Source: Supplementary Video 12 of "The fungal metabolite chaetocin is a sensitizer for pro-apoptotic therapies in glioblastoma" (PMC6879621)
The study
The authors treat cultured human glioblastoma cell lines with chaetocin, a compound known as an unselective histone methyltransferase inhibitor, alone or together with agents that act on the cell death machinery, and compare the responses by viability assays and live imaging.

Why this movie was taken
It is the combined-treatment member of a set of four (untreated control, chaetocin alone, ABT263 alone, both together). U87MG cells receive chaetocin (100 nM) and ABT263 (1 µM), an inhibitor of the anti-apoptotic proteins Bcl2 and BclXL, at the same time. Single panel, greyscale transmitted light, with no fluorescent marker. Olympus Xcellence Pro inverted microscope, 10x air objective, 37 °C, 5% CO2. Imaging began right after the drugs were added, one frame every 5 min for about 24 h (288 frames). No clock or scale bar is visible in the frames.

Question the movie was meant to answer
How do the shape, behaviour and survival of U87MG cells change, if at all, over a day in both drugs, and when?

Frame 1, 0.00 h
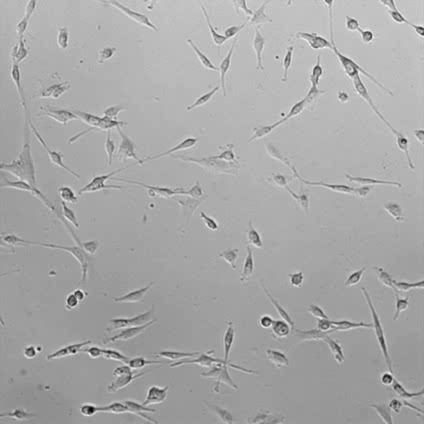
These U87MG glioblastoma cells are still attached and polarised as the drugs reach them, so this frame is effectively the baseline. Most are spindle-shaped or bipolar, with long tapering processes, and a few spread into broad, thin lamellae. That shape depends on adhesions to the substrate and an intact actin and microtubule skeleton. The cells are sparse, and many touch end to end in chains, as motile glioma cells often do. A few are compact and round, some in pairs; they could be mitotic, newly divided, poorly attached or already dying, and one frame cannot separate these.

In cells like these, Bcl2 and BclXL normally restrain Bax and Bak, which would otherwise permeabilise the outer mitochondrial membrane, release cytochrome c and activate caspases. ABT263 occupies the groove with which Bcl2 and BclXL hold pro-death proteins, but largely spares Mcl1, which can keep cells alive. Chaetocin inhibits histone methyltransferases and, in other work, also raises oxidative stress. The experiment asks whether chaetocin stress becomes lethal once this brake is weakened. If apoptosis follows, cells should retract, round up and bleb; unlabelled transmitted light can show that, but not caspase activity or mitochondrial permeabilisation.

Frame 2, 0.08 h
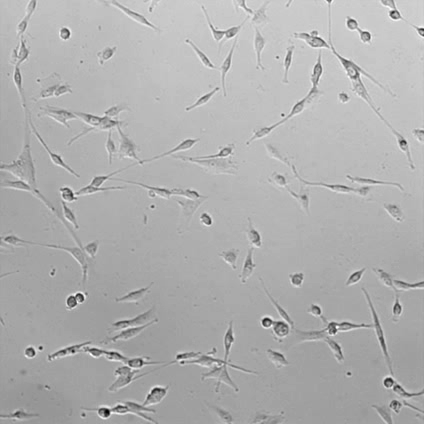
A few U87MG cells are contracting within the first minutes, while most keep their processes and stay attached. Near the upper left, one short elongated cell has become a compact sphere, and a tapered cell near the centre has also rounded. In the branched chain at the lower right, one cell has drawn into a small body still tethered by a thin strand, and its neighbour has become compact and lumpy. Elsewhere some cells extend or shift their processes, so motility continues.

Rounding this quick probably means actomyosin contraction together with loosening adhesions. Mitotic entry would explain smooth spheres, and handling stress is also possible. The lumpy cell could be starting to bleb, but one frame cannot show whether that lasts. Loss of histone methylation would probably act too slowly to explain this. ABT263 can act sooner in primed cells, but a drug effect remains unproven. The cells already round show no clear respreading or fragmentation, so their fate stays open.

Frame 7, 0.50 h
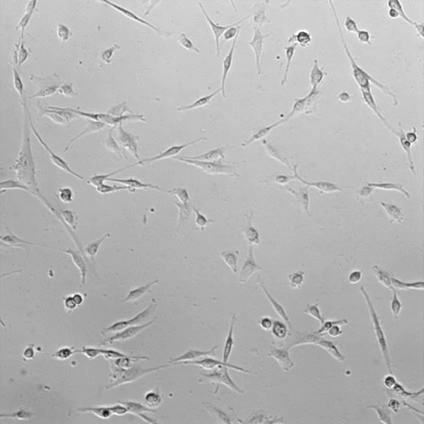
Many U87MG cells are contracting and several are recovering, so early rounding is not a reliable sign of death. The cell near the centre stayed spherical for about 25 minutes, then put out processes again without visibly dividing, which argues against mitosis in that cell. The upper-left sphere has also flattened. At the top of the upper-right chain, a spindle cell lost its process within one frame, then slowly grew a thin new one.

That fast collapse and slower regrowth probably reflects release of adhesions under actomyosin tension, followed by actin-driven protrusion. It fits ordinary glioma motility or adjustment after handling; a drug contribution cannot be excluded.

Other cells have not recovered: several former spindles are now round, and one near the top and the cell at the left end of the lower-left chain are compact and lumpy. These could be early blebbing cells, but their persistence needs following. Most cells remain attached and polarised, with no wave of death.

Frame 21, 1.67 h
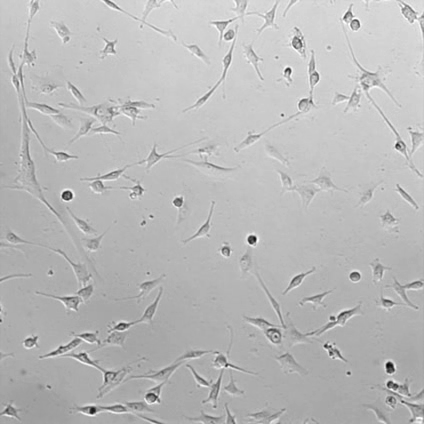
Most U87MG cells are still remodelling and migrating, while a small minority now looks more convincingly like it is dying. The round pair at lower left spread one after the other, the first by about 0.9 h and the second after about 1.25 h. This fits daughters reattaching after a division, though none was seen. The small cell just below the centre grew several processes, then settled into a spindle, so its protrusion machinery still works. The lumpy cell at the left end of the lower-left chain also appears to have respread, which weakens the earlier suspicion of blebbing.

Other cells collapsed. The long spindle at lower right retracted between 0.67 and 0.92 h and remains compact. A cell to its left shrank by 1.09 h into a knobbly body that has persisted, probably apoptotic blebbing. A cell near the centre rounded by 1.25 h, which could equally be mitosis. Early caspase activation in primed cells is plausible, but the movie cannot attribute it to either drug.

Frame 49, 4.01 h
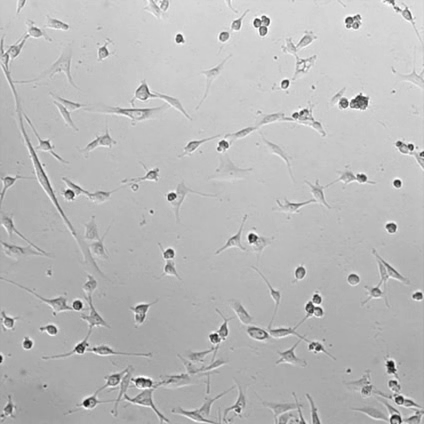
U87MG cells are now dying one by one, probably by apoptosis, while most of their neighbours stay attached and keep migrating. In the upper-right chain, two cells rounded by 2.09 h and broke into lobes by 2.43 h; their remains now sit against a still-spread cell. The large branched cell beside them withdrew some of its processes but was still polarised at 3.01 h. Within the next five minutes it collapsed into a blebbing mass while its long process broke into beads, and it has not respread. A small cell joined to it let go at the same moment and drew into a sphere by 3.18 h; it put out stubs for a while but is dark and round again.

The long, variable wait and quick collapse fit a threshold: each cell probably reaches mitochondrial permeabilisation at its own time, after which caspases cleave ROCK1 and actomyosin contraction drives blebbing (PMC8087448). Differences in Mcl1 or in priming could explain the survivors. One cell near the top has instead become vacuolated while still attached, possibly a different stress response. Such early deaths fit Bcl2/BclXL inhibition, but this movie alone cannot separate ABT263 from the combination.

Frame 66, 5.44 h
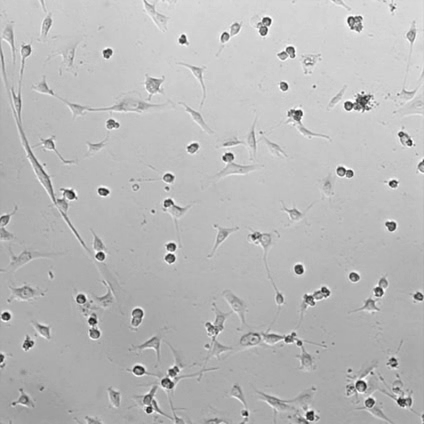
U87MG cells are now losing attachment faster, and many more have been converted into compact bodies, so death is no longer confined to a small minority. The collapses remain staggered. In the lower-left cluster, one cell shortened its long process by about 4.7 h, and it and its neighbours had drawn up into a column of spheres by 5.2 h. In the central pair, the spindle partner of an already round cell contracted within about half an hour and has stayed round for nearly an hour. It rounded separately rather than splitting from its neighbour, so this pair is not a pair of mitotic daughters.

The blebbed mass at upper right has scattered into small pieces, probably apoptotic bodies, which strengthens the reading of caspase-driven death there. Other spheres have not fragmented, so their stage is uncertain. One upper-left cell rounded, then respread by 5.4 h, so contraction is still reversible in some cells. The vacuolated cell remains attached, and many spindles still migrate, perhaps protected by Mcl1.

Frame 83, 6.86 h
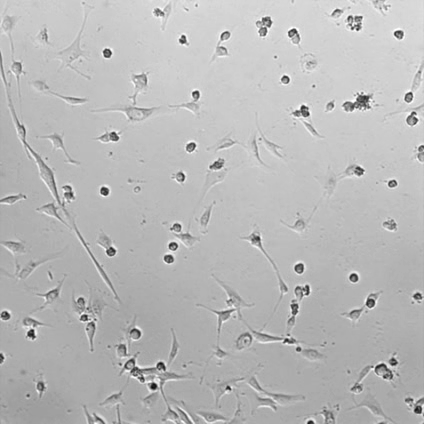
U87MG cells keep dying one at a time, but the survivors remain vigorous, so the population has not collapsed. Above the centre, a spindle retracted into a small body between about 6.4 and 6.6 h. The spindle beside the scattered apoptotic pieces shrank between 6.44 and 6.52 h, and new spheres appeared at the right. By contrast, one central cell rounded at 5.9 h, was extending again by 6.2 h and then migrated as a spindle, so contraction alone still does not mark commitment.

Some bodies are moving to a later stage. One blebbed body at the right lost contrast between 6.6 and 6.9 h, probably as its membrane failed in secondary necrosis; without a dye this is unproven. The vacuolated cell looks similarly pale but behaves differently: it withdrew its processes and flattened into a disc whose thin rim keeps advancing and withdrawing from frame to frame. That favours a living cell spreading a lamella over a ruptured one, although its vacuoles suggest it is stressed.

Living cells also carry compact bodies as they crawl, as at the centre. Adhesion to corpses could explain this; engulfment is possible but not shown.

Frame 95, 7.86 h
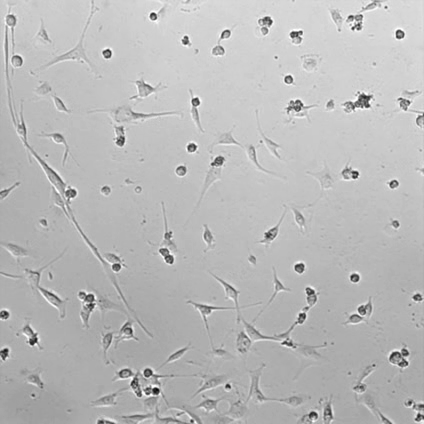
U87MG cells are still balanced between recovery and death, with fewer new collapses than around 5 h. One small spindle near the centre rounded by about 7.2 h, stayed compact past 7.5 h, then re-extended without dividing. A long cell right of centre pulled apart from its partner, contracted by 7.2 h, then elongated again with a dark body attached. Their adhesions and cytoskeleton clearly still work. By contrast, a tapered upper-left cell became a sphere that persists, and a spindle at the far right is now a lobed mass, probably apoptotic.

Corpses are also ageing: one isolated sphere on the left, dense at 7.11 h, crumpled and lost contrast within five minutes. So abrupt a change fits its membrane rupturing in secondary necrosis, though no dye reports it.

The carried bodies behave differently. One rode on a lower-central spindle, then was left behind by 7.5 h, which supports surface adhesion. At lower left, a cell spread around a round body that now lies centrally, compatible with engulfment but equally with a corpse on top.

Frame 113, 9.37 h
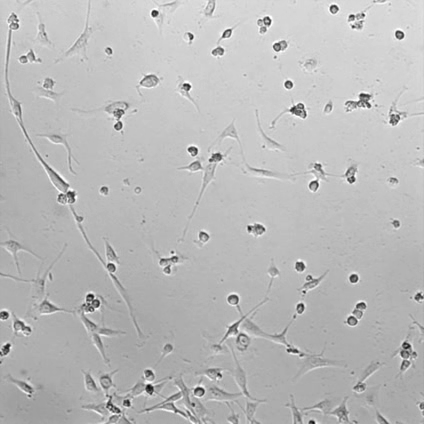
U87MG cells still show both outcomes of contraction, recovery and collapse. Just left of centre, a sphere put out a process by 8.11 h, crawled up to a neighbouring corpse and spread again. The small cell below it contracted by 8.86 h, re-elongated by 9.11 h and rounded again, so its adhesions are cycling rather than failing for good.

Other cells collapsed. The spindle carrying a dark body right of centre lost its process by 8.11 h, flattened around the body for nearly an hour, then shrank into a lobed mass by 9.11 h, probably apoptotic. At the right, spread cells became clustered spheres by about 8.4 h, and a corpse nearby has paled, in keeping with secondary necrosis.

One upper-left sphere became two adjacent smaller bodies by 8.86 h, and one has since spread. That suggests mitosis, so some spheres counted earlier as possible casualties may be dividing cells. If so, the drugs have not stopped the cycle in every survivor.

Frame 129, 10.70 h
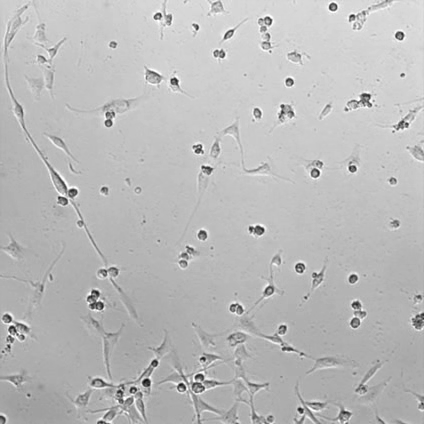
U87MG cells continue to die individually, but some recover and some probably divide. The pale disc at upper right, the former vacuolated cell, drew in between 10.03 and 10.37 h and regained a tapered shape with short processes, so it had been alive and thinly spread.

Right of the lower centre, a cell that rounded soon after 9.1 h stayed a smooth sphere until 10.54 h, then became two equal, touching spheres by 10.62 h. That is probably mitosis after a little over an hour of rounding; apoptotic splitting cannot be excluded until the halves spread. In the upper left, the two bodies from the earlier split are now two spread cells, so both daughters reattached. Division therefore still occurs in both drugs.

Above this, right of centre, a spindle shortened by about 9.9 h, stayed rod-like past 10.5 h, then rounded by 10.70 h; its fate is open. A sphere left of centre broke into lobes by 10.29 h, probably apoptotic fragmentation, while the small cell beside it crawled on as a spindle. The small central cell that kept contracting and re-extending has now rounded, with a knobbly surface around 10 h, and has stayed compact since. At left, a spread cell beside the long process rounded between 10.03 and 10.29 h.

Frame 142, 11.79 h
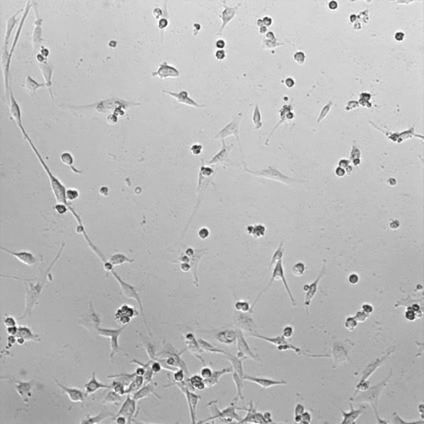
U87MG cells keep swinging between contraction and recovery, and cells hidden among corpses prove to be alive. In the clump left of the lower centre, a process grew out from about 11.0 h, lengthened until 11.6 h, then vanished within about five minutes as the clump shifted toward where it had pointed and compacted. A living cell probably pulled corpses along before its anchorage failed; its fate is open.

On the long chain, a sphere gradually respread, and near the centre a thin cell bearing three round bodies extended. The recovered disc cell at upper right became lumpy by about 10.9 h and has stayed compact, so that recovery was brief. The two halves of the sphere that split at 10.6 h have not spread after more than an hour, unlike the upper-left pair; if they are daughters, both drugs may be hindering their reattachment.

A left spindle also contracted onto its tail, and a top spindle collapsed beside two spheres. Abrupt rounding followed by slower regrowth again suggests adhesion release, then actin-driven spreading; the new spheres are uncommitted for now.

Right of centre, one sphere has paled, possibly through secondary necrosis.

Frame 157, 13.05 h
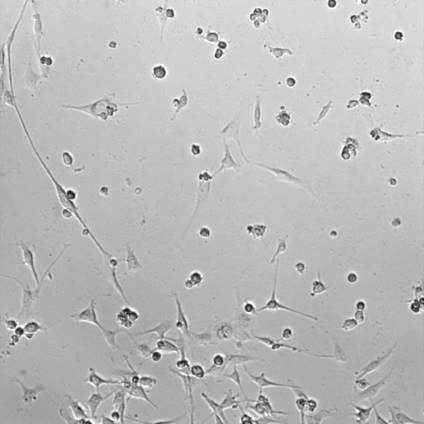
U87MG cells are still splitting between reversible contraction and lasting collapse. Left of the lower centre, a flat cell bearing three round bodies drew in by 12.04 h and has stayed compact for an hour. Right of centre, a body-carrying cell kept its tail through 12.63 h, then became a lumpy mass by 12.88 h, probably by apoptotic contraction.

Other cells regained shape. An upper-central spindle rounded by 12.38 h and re-extended by 13.05 h. The upper-right cell that rounded near 11.2 h apparently sprouted spikes by 12.38 h, then became a spindle, so that sphere was not a corpse. The clump left of the lower centre pushed out another projection by 12.21 h, but it compacted again by 12.88 h, suggesting a living cell whose adhesions repeatedly fail.

A large upper cell has stayed spherical since 12.04 h; mitosis and death both remain possible. In the long-tailed upper-left cell, attached bodies now lie within its outline, compatible with engulfment or with corpses carried on top.

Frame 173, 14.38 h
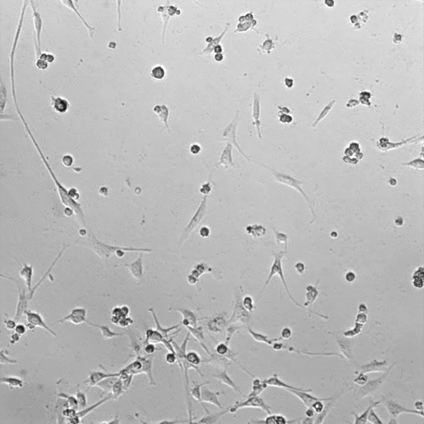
U87MG cells that had been migrating normally are still contracting abruptly, even late in the day. The upper-left cell with bodies inside its outline stretched into a spindle by 13.97 h and kept that shape at 14.13 h, then became a dark, compact mass within about ten minutes. Apoptosis is plausible but recovery remains possible, and the collapse does not settle whether the bodies had been engulfed. The large upper sphere has now stayed round for over two hours, making an ordinary, short mitosis less likely; mitotic delay or death fit better.

Survivors keep rebuilding polarity. Near the centre, the flat cell bearing three round bodies, compact since 12.04 h, swelled and loosened at 13.46 h, then flattened beneath its cargo by 13.55 h: the three bodies now stand in a row again on a thin lamella with a new extension. About an hour and a half of dense contraction was therefore not death. The lower cell on the long chain withdrew its leading process, then extended another in a new direction, still carrying a corpse; its protrusion machinery therefore works. A lobed cell at lower left became a spindle again, while the upper-right recovered cell rounded once more, leaving short spikes, probably retraction fibres.

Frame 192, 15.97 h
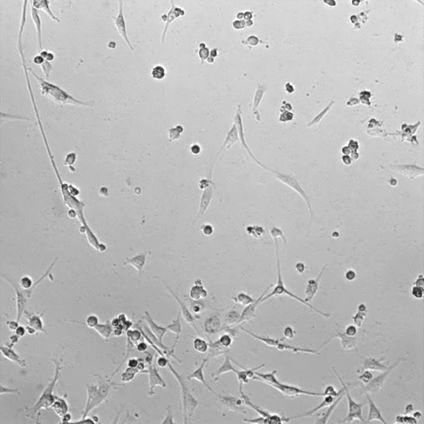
U87MG cells remain poised between rescue and loss, and the dark, compact upper-left cell that I suspected was apoptotic has recovered. It was still round at 14.80 h, but had elongated by 15.14 h and is now a large spindle with new processes. Even dense, complete rounding can therefore precede actin-driven spreading, so that contraction was not committed death.

The upper-right spiked cell also became a spindle by 15.05 h, then rounded again, as though its adhesions form but do not hold. The lower cell on the long chain withdrew its sideways process by about 15 h and narrowed along the chain axis, a corpse at its tip. Near the lower centre, one of the bodies left by the split at 10.6 h drew out into a teardrop around 15 h, as if it were at last beginning to reattach.

Other cells contracted. The flat cell with three bodies held its lamella until 15.05 h, then became a dense mass by 15.22 h. The upper-central, body-carrying cell spread from about 14.7 to 15.5 h, then rounded by 15.64 h. At far right, the body-bearing spindle spread thinly beneath its bodies while a strand still joins it to a lobed group. A lower-left cell rounded by about 14.7 h and stays uncommitted. The large upper sphere, round for almost four hours, now looks lumpy, favouring death over mitotic delay.

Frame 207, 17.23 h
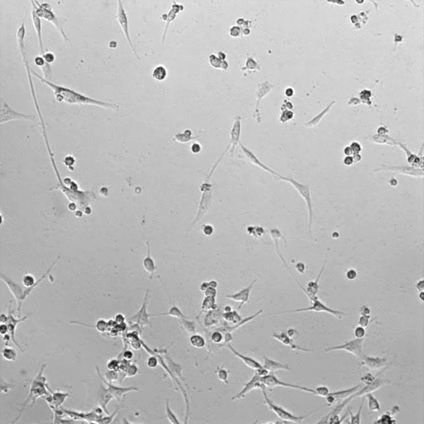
U87MG cells are still exchanging places between the contracted and spread states, and several lumpy bodies prove to hold living cells. Near the lower centre, the teardrop cell, probably one of the two bodies from the 10.6 h split, sprouted processes by 16.2 h and is now polarised. If it is a daughter, it reattached only after about five hours. The upper-right cell that keeps rounding has spread once more. The upper-left recovered spindle kept lengthening, so its recovery is durable. At far right, the cell spread beneath its bodies still holds the strand to the lobed group, so it is probably alive.

The lower cell on the long chain withdrew its narrow leading end by about 16.6 h, then flattened into a broad lamella, leaving corpses around its edge; they were probably attached, not engulfed.

Losses continue. A flat cell near the lower centre darkened and became lobed by about 16.5 h, probably apoptotic. The triangular cell left of centre kept its shape until 16.8 h, then contracted within about ten minutes onto a thin process; its fate is open. The large upper sphere, round for over five hours, has neither divided nor fragmented.

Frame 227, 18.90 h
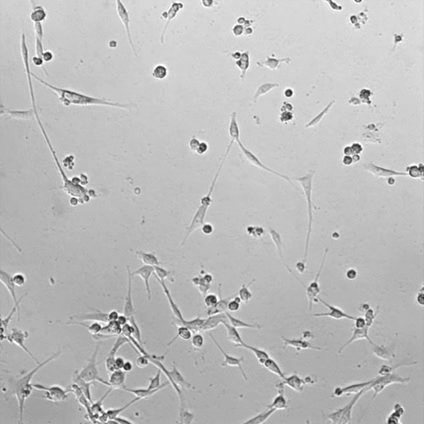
U87MG cells are still recovering and collapsing in parallel, and recoveries dominate near the lower centre. The cell that had contracted onto a thin process flattened again by 17.8 h and now touches neighbours that crawled and stretched toward it, so that collapse was not death. A small rounded cell below the clump sprouted processes by 17.5 h and migrates as a spindle. The upper-central, body-carrying cell, largely compact since 15.6 h, pushed out a tail by 17.9 h, lost it by 18.4 h and is elongated again: even about two hours of contraction need not mean commitment. Their actin and adhesion machinery evidently still works, perhaps because Mcl1 keeps mitochondria intact.

Losses differ in form. At far right, one spread cell became a pale, granular remnant by about 18.0 h, probably through membrane rupture rather than ordinary rounding. Its elongated neighbour persists. An upper-left cell rounded by 18.3 h, and a triangular cell right of the lower centre narrowed to a spindle, then rounded within five minutes at 18.3 h; both fates are open. The large upper sphere remains unchanged after nearly seven hours.

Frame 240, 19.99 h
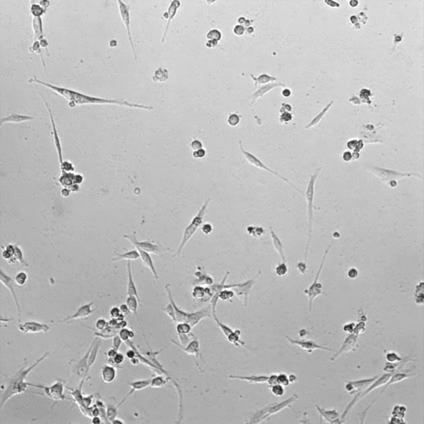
U87MG cells are still contracting and recovering in parallel, but one long-uncertain case is now settled. The large upper sphere kept its dense, round outline through 19.23 h, then became a pale, granular remnant by 19.40 h. After more than seven hours without dividing, its membrane has probably ruptured, so it died, whether or not mitotic arrest came first.

The upper-central cell rounded again by about 19.1 h and drifted away with its bodies, so its recovery did not hold. On the long chain, the corpse-carrying lamella drew into a compact cluster between about 18.7 and 19.2 h, and a spindle then slid down the strand toward it. Below the lower centre, chained cells pulled apart and spread, then several contracted into a cluster of lumpy spheres between 19.48 and 19.57 h. The top of the central chain rounded by 19.07 h, perhaps recoiling as adhesions released; these fates are open.

By contrast, a small sphere near the lower centre sprouted processes by 19.07 h and has spread, while the recovered upper-left spindle keeps lengthening. These survivors still have working adhesions and actin.

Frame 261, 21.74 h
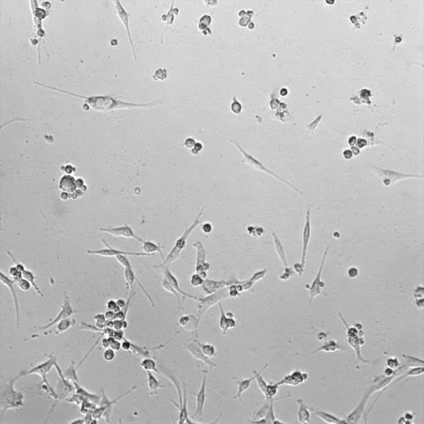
U87MG cells keep cycling between contraction and spreading, while older corpses break down. The last spindle of the long chain, which had slid down the strand, shortened its trailing process steadily from about 20.0 h and had withdrawn it into the cluster below by 20.8 h, where a large sphere now persists; its fate is open. The upper-central, body-carrying cell elongated again by about 20.57 h and has since recompacted. Near the lower centre, a body-bearing cell rounded, put out a process by 20.74 h, rounded again and is extending once more. Its actin machinery evidently works, but its adhesions probably do not hold.

A nearby sphere paled by 20.4–20.6 h and a clear, balloon-like disc now sits beside a dark remnant, probably membrane swelling in secondary necrosis, although a thin cell spread beneath a corpse could look similar. The dark sphere tethered to a spindle paled, then broke up by 21.41 h, while that spindle stayed intact, so contact with a dying cell need not be lethal. The upper-left recovered cell is still spread, more than six hours after its recovery.

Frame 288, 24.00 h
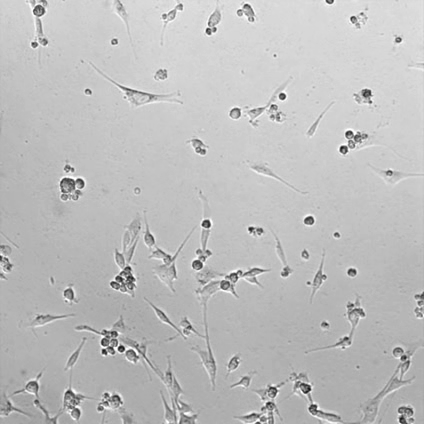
After a day in both drugs, U87MG cells have died in part and in a staggered way: corpses are scattered throughout, yet many survivors still adhere, polarise and crawl. Right of centre, a spindle collapsed by 22.08 h, shedding a small fragment, and remains a dark sphere two hours later, its fate open. The upper-left survivor withdrew its long process by about 22.7 h, grew another at a new angle, and by 24.00 h had left behind a small body it had carried for hours; that body was therefore attached, not engulfed. The body-bearing cell near the lower centre rounded by 22.08 h and respread against its neighbours by about 23.3 h. At upper right of centre, a spindle has emerged from a group of corpse-like bodies. Left of the lower centre, the corpse clump split in two by about 22.3 h, probably pulled by attached living cells.

The balloon-like disc faded without forming processes, favouring a ruptured cell's swollen membrane over a spread cell.

Uneven Mcl1 or apoptotic priming could explain survival. Drug synergy cannot be judged from this movie alone.

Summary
U87MG shape reflects a balance between actomyosin tension, adhesion and actin-driven protrusion. Bcl2 and BclXL normally keep mitochondria intact under stress. With both drugs present, cells began attached and mostly spindle-shaped, and some rounded within minutes, but several respread by 0.5–1.7 h. From about 1–3 h, single cells collapsed into knobbly or lobed bodies, one of them in five minutes, probably by caspase-driven apoptosis, although no marker confirms it. Compact bodies accumulated steadily, from about 9 in the field during the first hour to about 45 at 5.5 h, then levelled off while losses continued at staggered times. That pattern fits each cell crossing its own mitochondrial threshold.

Older corpses scattered into pieces or paled, some within five minutes, probably through secondary necrosis. Meanwhile, many cells alternated between contraction and spreading, so rounding alone did not mark death. Two spheres split in two after about an hour or more of rounding, at about 8.8 and 10.6 h, probably by division. One large sphere instead stayed round for over seven hours, then became a pale remnant at about 19.4 h. At 24 h, corpses lay among many attached, polarised survivors, which were crawling and in some cases carrying dead bodies.

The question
The movie answers this partly. It shows clearly that shape and survival change: mostly polarised cells at 0.00 h, isolated collapses by 3.26 h, many compact bodies at 5.44 h, and corpses mixed with motile survivors at 10.70, 17.23 and 24.00 h. Death is therefore early, staggered and incomplete over a day, with blebbing and fragmentation that suggest apoptosis. It does not establish the mechanism, because caspase activity, mitochondrial permeabilisation and membrane integrity are unlabelled. A death rate cannot be given either: reversible rounding, drifting bodies, corpse clumps and division confound simple counts.

The companion movies help with attribution. Untreated cells also lose compact bodies in the first hour, so early respreading is probably settling after handling, and some also round and respread later, so reversible contraction is not peculiar to the drugs. Compact bodies show no sustained rise without treatment; in either single drug they rise less than two-fold from a higher start. The five-fold early rise and the scattered, fragmented corpses are most marked with both drugs. This is one field per condition, with different cell density and focus, so it supports a stronger combined effect without measuring synergy.

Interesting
First, contraction is often reversible. The dark upper-left cell of 14.38 h was spreading by 15.14 h and remained attached at 24 h. A cell bearing three bodies flattened again after about an hour and a half as a dense mass, then recontracted. I am confident of the shape recovery, less of its cause. Cells might recover after limited caspase activation, as in anastasis elsewhere (PMC5655817), or merely lose and rebuild adhesions; the untreated cells make the second more likely for brief rounding. A caspase reporter with an adhesion marker would distinguish these.

Second, living cells carry, and sometimes shed, corpses. Surface adhesion is well supported, since bodies were left behind at 7.5 and 24 h; engulfment is only possible. Confocal imaging of pH-sensitive labelled corpses would test uptake, and comparing carriers with non-carriers would show whether carrying affects survival.

Third, round cells had different outcomes. One pair of probable daughters spread within about an hour, another stayed compact and one member apparently reattached only after about five hours, and the large sphere persisted for over seven hours before apparent rupture. Late spreading could reflect weak adhesion in drugged daughters, and the long-lived sphere mitotic arrest followed by death; confidence is moderate in the outcomes, low in the cause. A chromatin label, membrane-impermeant dye and caspase inhibition would help.

